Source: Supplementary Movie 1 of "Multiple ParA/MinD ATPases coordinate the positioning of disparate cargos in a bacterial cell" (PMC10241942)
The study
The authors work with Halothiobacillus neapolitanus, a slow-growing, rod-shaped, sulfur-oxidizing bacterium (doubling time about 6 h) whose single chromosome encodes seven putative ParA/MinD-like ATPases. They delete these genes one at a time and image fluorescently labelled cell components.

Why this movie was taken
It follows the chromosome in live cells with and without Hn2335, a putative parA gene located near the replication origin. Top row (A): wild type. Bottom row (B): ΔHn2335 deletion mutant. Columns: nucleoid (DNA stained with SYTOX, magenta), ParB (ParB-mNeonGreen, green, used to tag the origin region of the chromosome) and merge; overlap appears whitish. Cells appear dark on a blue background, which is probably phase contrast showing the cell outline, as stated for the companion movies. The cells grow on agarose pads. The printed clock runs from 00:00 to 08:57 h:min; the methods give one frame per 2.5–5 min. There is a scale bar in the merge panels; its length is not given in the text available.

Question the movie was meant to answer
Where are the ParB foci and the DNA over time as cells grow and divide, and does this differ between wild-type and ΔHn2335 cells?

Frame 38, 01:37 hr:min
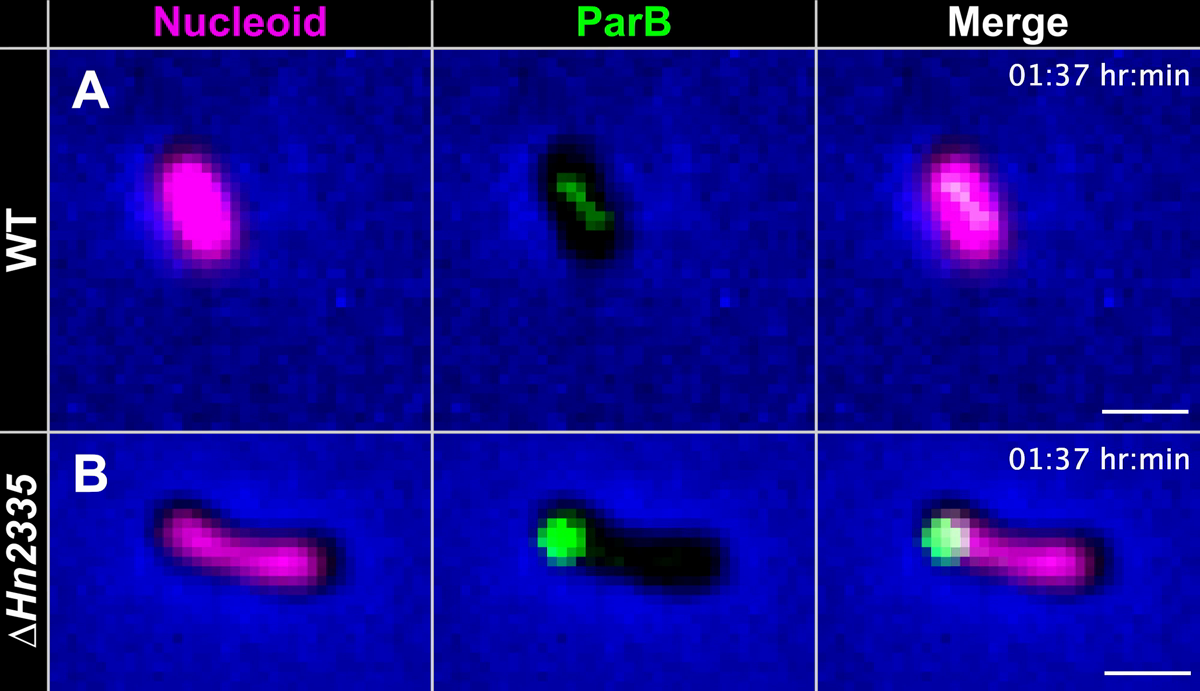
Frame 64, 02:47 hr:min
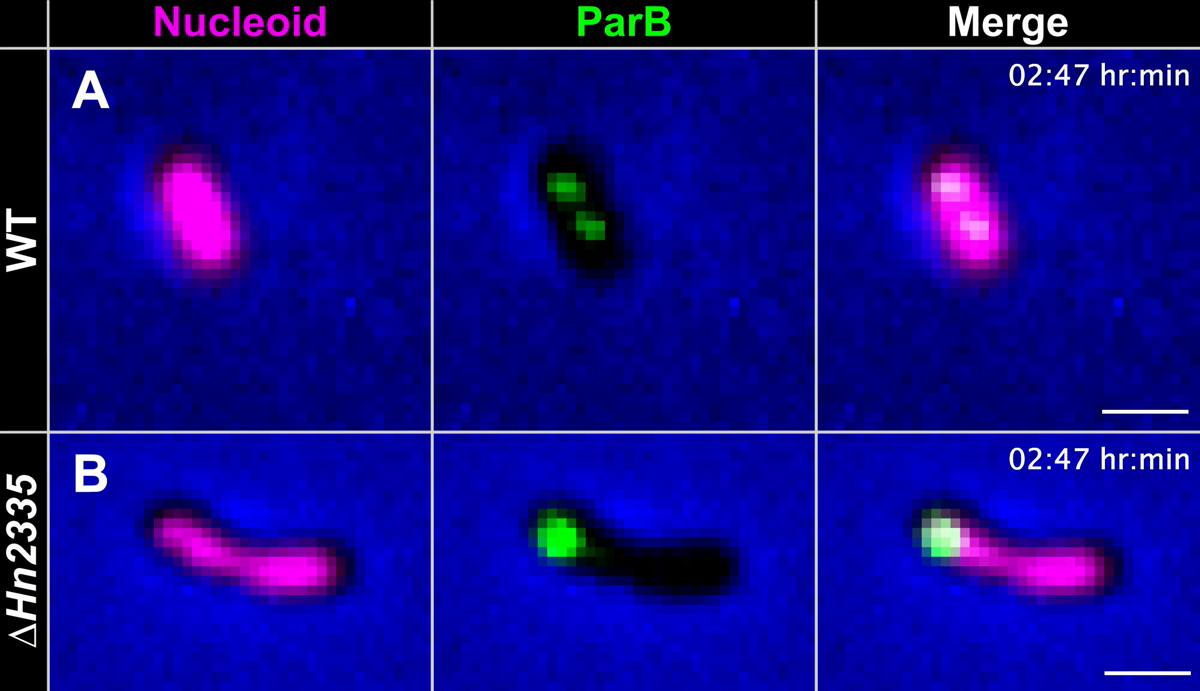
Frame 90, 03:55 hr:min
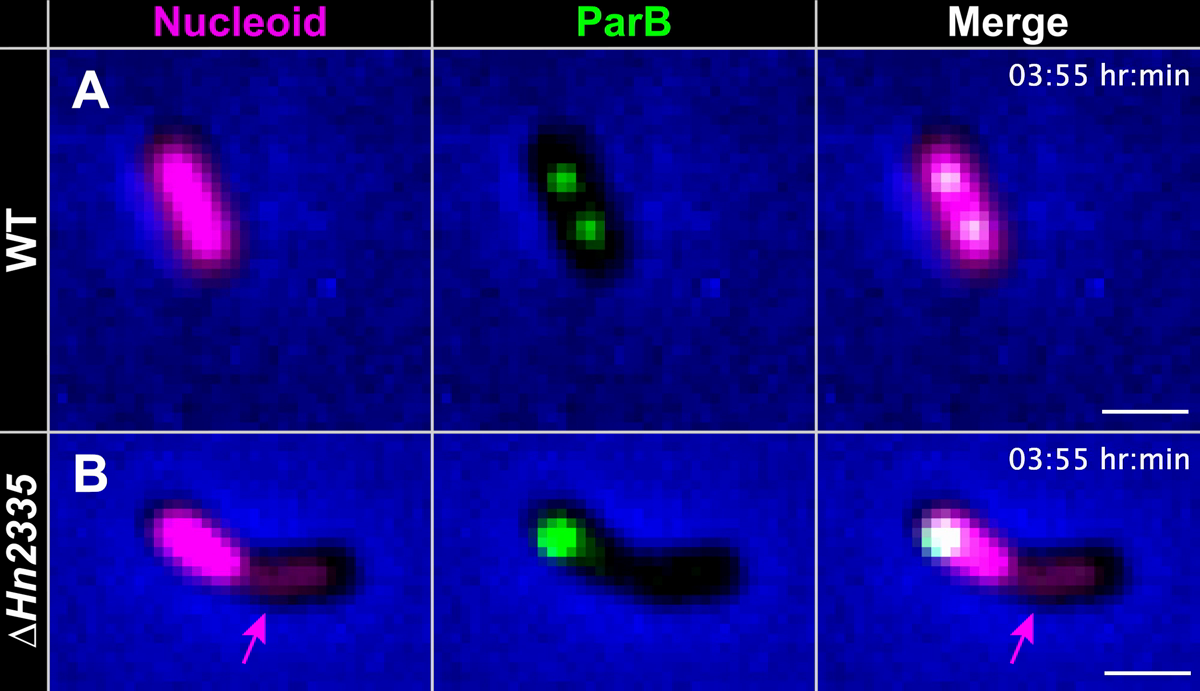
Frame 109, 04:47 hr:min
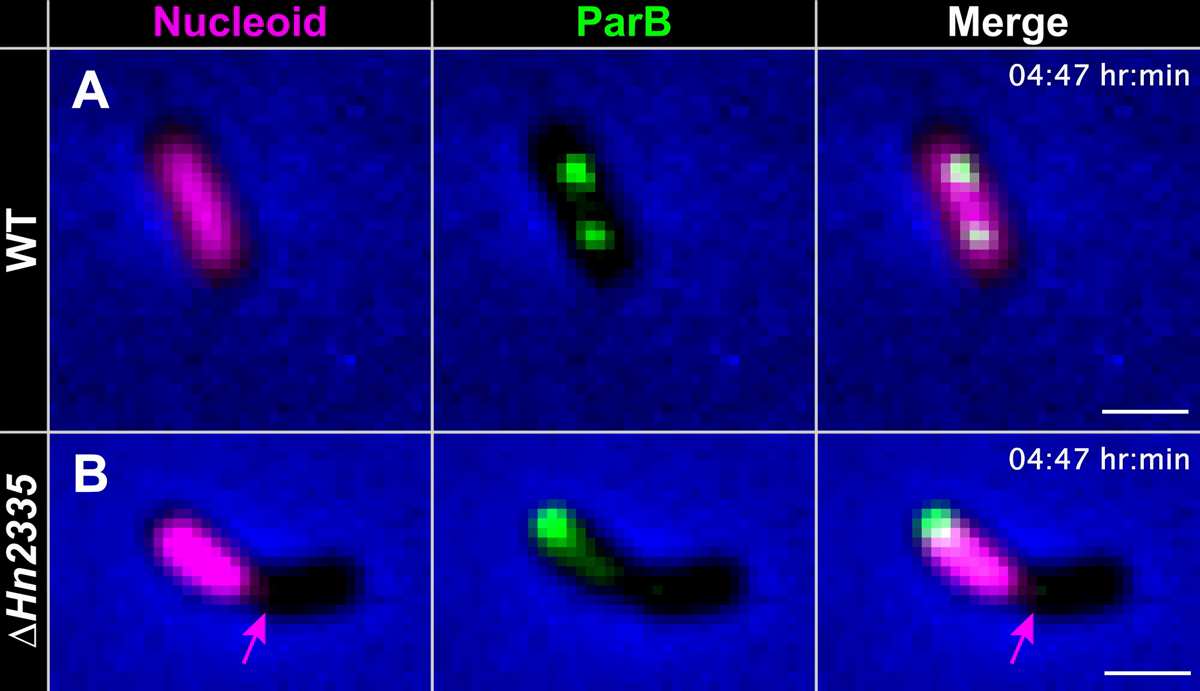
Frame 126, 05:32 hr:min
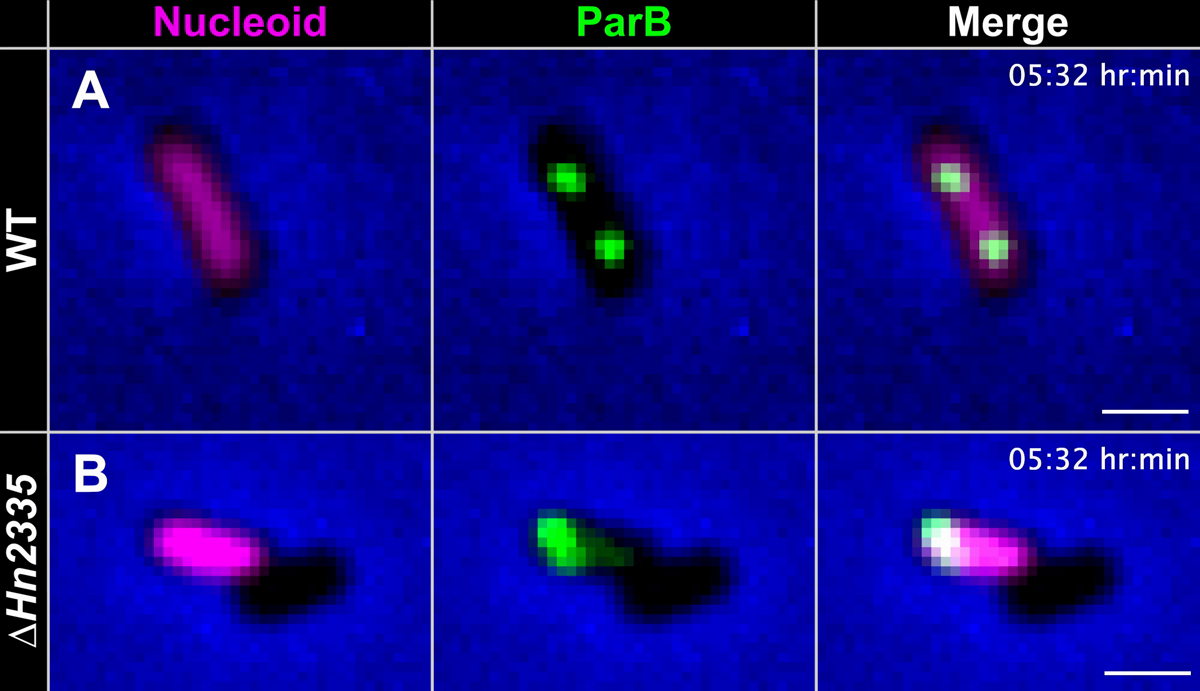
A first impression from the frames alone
DNA moves from the DNA-richer half into the DNA-poorer half, toward ParB, without loss of total signal. Frames: until about 03:25 the half without ParB holds more SYTOX signal. By 03:32 the halves are about equal and thinly joined. By 03:55 the far half is dim and the ParB-side half saturated, and my notes measured nearly matching loss and gain. Established: FtsK/SpoIIIE-type septal pumps can move much of a chromosome through a closing septum in tens of minutes, in a sequence-directed way. Inference: filling the already less-than-empty compartment until the other is cleared looks like powered, directional transport and not breakdown, even redistribution or simple guillotining. The authors mark this region with arrows, so the event is known to them; its direction against the DNA imbalance and its speed are the parts worth pursuing. Saturation in the receiving half means the gain is uncertain.

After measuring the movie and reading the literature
DNA drains through the division waist towards ParB
In the one filmed mutant cell lacking the chromosome-partitioning ATPase ParA, about half of the stained DNA leaves one half of the dividing cell and appears in the other, ParB-marked half within about 45 minutes, an event the authors already call chromosome spooling and which resembles the DNA pumping known from E. coli.

One stained ΔparA (ΔHn2335) cell was filmed through division, and in it (1 of 1) DNA leaves the half without ParB and accumulates in the ParB half. What drives this cannot be tested here: there is no labelled motor, motor mutant or septum marker.

Two parts of the first reader's title need narrowing. The emptied half was not clearly richer: it held 50.5-58% of the SYTOX signal depending on where the waist is drawn. And signal is only roughly conserved. Gain is 0.90 of loss while little is clipped, 0.77 near frame 94 and 0.60 near frame 110. Clipping hides part of the later gain and the total was already drifting down, but strict conservation is not shown.

The transfer itself is solid. Signal clear of the waist falls from 90% to 10% in about 43 minutes, then fades over half an hour. The half dims in place, then the remainder draws back to the waist. The emptied half keeps its outline and the pair hinges apart only afterwards. The wild-type cell keeps 49-51% per half until its pair bends.

This fits a septal DNA pump better than passive squeezing or breakdown, about 70% likely. My rate, 0.8-3 kb/s, rests on a recalled genome size and unknown copy number. Against it, the waist does not measurably narrow meanwhile, and one cell cannot exclude a motor-free process.

Other movies agree only indirectly. In 4 of 4 arrowed ΔparA divisions of one lineage, carboxysomes pile up at the waist, each time opposite the same cell; I measured one. ΔminD and ΔflhG show one event each, and in Movie 4 leftover ParB clears from the half that lost the focus. None has a DNA stain.

The paper already reports the event. It describes 'chromosome spooling' at the invaginating septum, shows this kind of sequence in Supplementary Fig. 2g with ParB staying on the receiving side, and builds carboxysome inheritance on it. I found no rate, intensities or mention of FtsK. The nearest work, PMC5345879, shows FtsK carrying up to 80% of an E. coli chromosome one way into the oriC compartment, sometimes against the DNA majority when the origin is off-centre. A polar ParB cluster is such a case, so the direction is expected. What remains new is one cell's time course.

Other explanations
1. Passive squeezing or entropic/condensation-driven retraction of one connected nucleoid through the waist, no motor (about 22%). For: the remaining nucleoid compacts; one cell cannot exclude it. Against: DNA fills an already loaded half until the other is empty, and the waist does not measurably narrow meanwhile.
2. Degradation or guillotining in the far half plus independent brightening (about 5%). For: gain/loss below 1 at every stage, total falls 20% by frame 110. Against: shortfall is only 10% when clipping is low, the total was falling before, timing is simultaneous, no remnant is left.
3. Dye, focus or display effect (about 3%). For: SYTOX uptake changes during the film. Against: steady background, merge panel agrees, front-like retraction.
4. Even mixing: excluded, end state about 98% to 2%.
Direction: 1 of 1 towards ParB; chance cannot be excluded from this cell. The 4 of 4 same-side result in Movie 5A is one lineage without ParB. Population data (about 25% of mutant cells without foci, brighter foci in the rest) agree but do not show transfer.

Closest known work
PMC5345879 (opened), nearest: E. coli with misplaced septa. Same: per-half nucleoid signal, up to 80% of a chromosome moved, one way, late in constriction, into the oriC compartment, sometimes against the DNA majority; SYTOX among the labels. Differs: many cells, FtsK implicated there, asymmetric septum and not ΔparA. Left as new: only the time course of one ΔparA cell in another species.
PMC10241942 (source, opened): the same event as 'spooling'; no kinetics or motor.
PMC11898615 (passages opened): C. glutamicum FtsK relocates earlier without SMC; parA/parB mutants give many anucleate cells; no transfer kinetics in the passages read.
PMC7515245 and PMC3646729 (abstracts only): SpoIIIE moves the rest of a chromosome into the origin-bearing forespore.
PMC3566199 (abstract only): chromosome segregation influences division site in C. glutamicum.

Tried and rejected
The size of the 'richer half' depends on the waist position, so it is kept only as level-to-slight. 'No loss' was weakened after the gain/loss ratio came out below 1 throughout. The printed 'B' inflated the ParB half in a check and was masked in a check. The first wild-type split chose wrong cuts; redone, frames from 182 discarded. The first repeated-frame count mixed colour channels and was redone. Movie 5 measurement first failed on memory and was later run for one event only; arrowed stretches of Movie 5 are frozen repeats. Genome size was not found by search. Movie 4 ParB alternates between halves before frame 52, so it does not show a fixed direction before then.

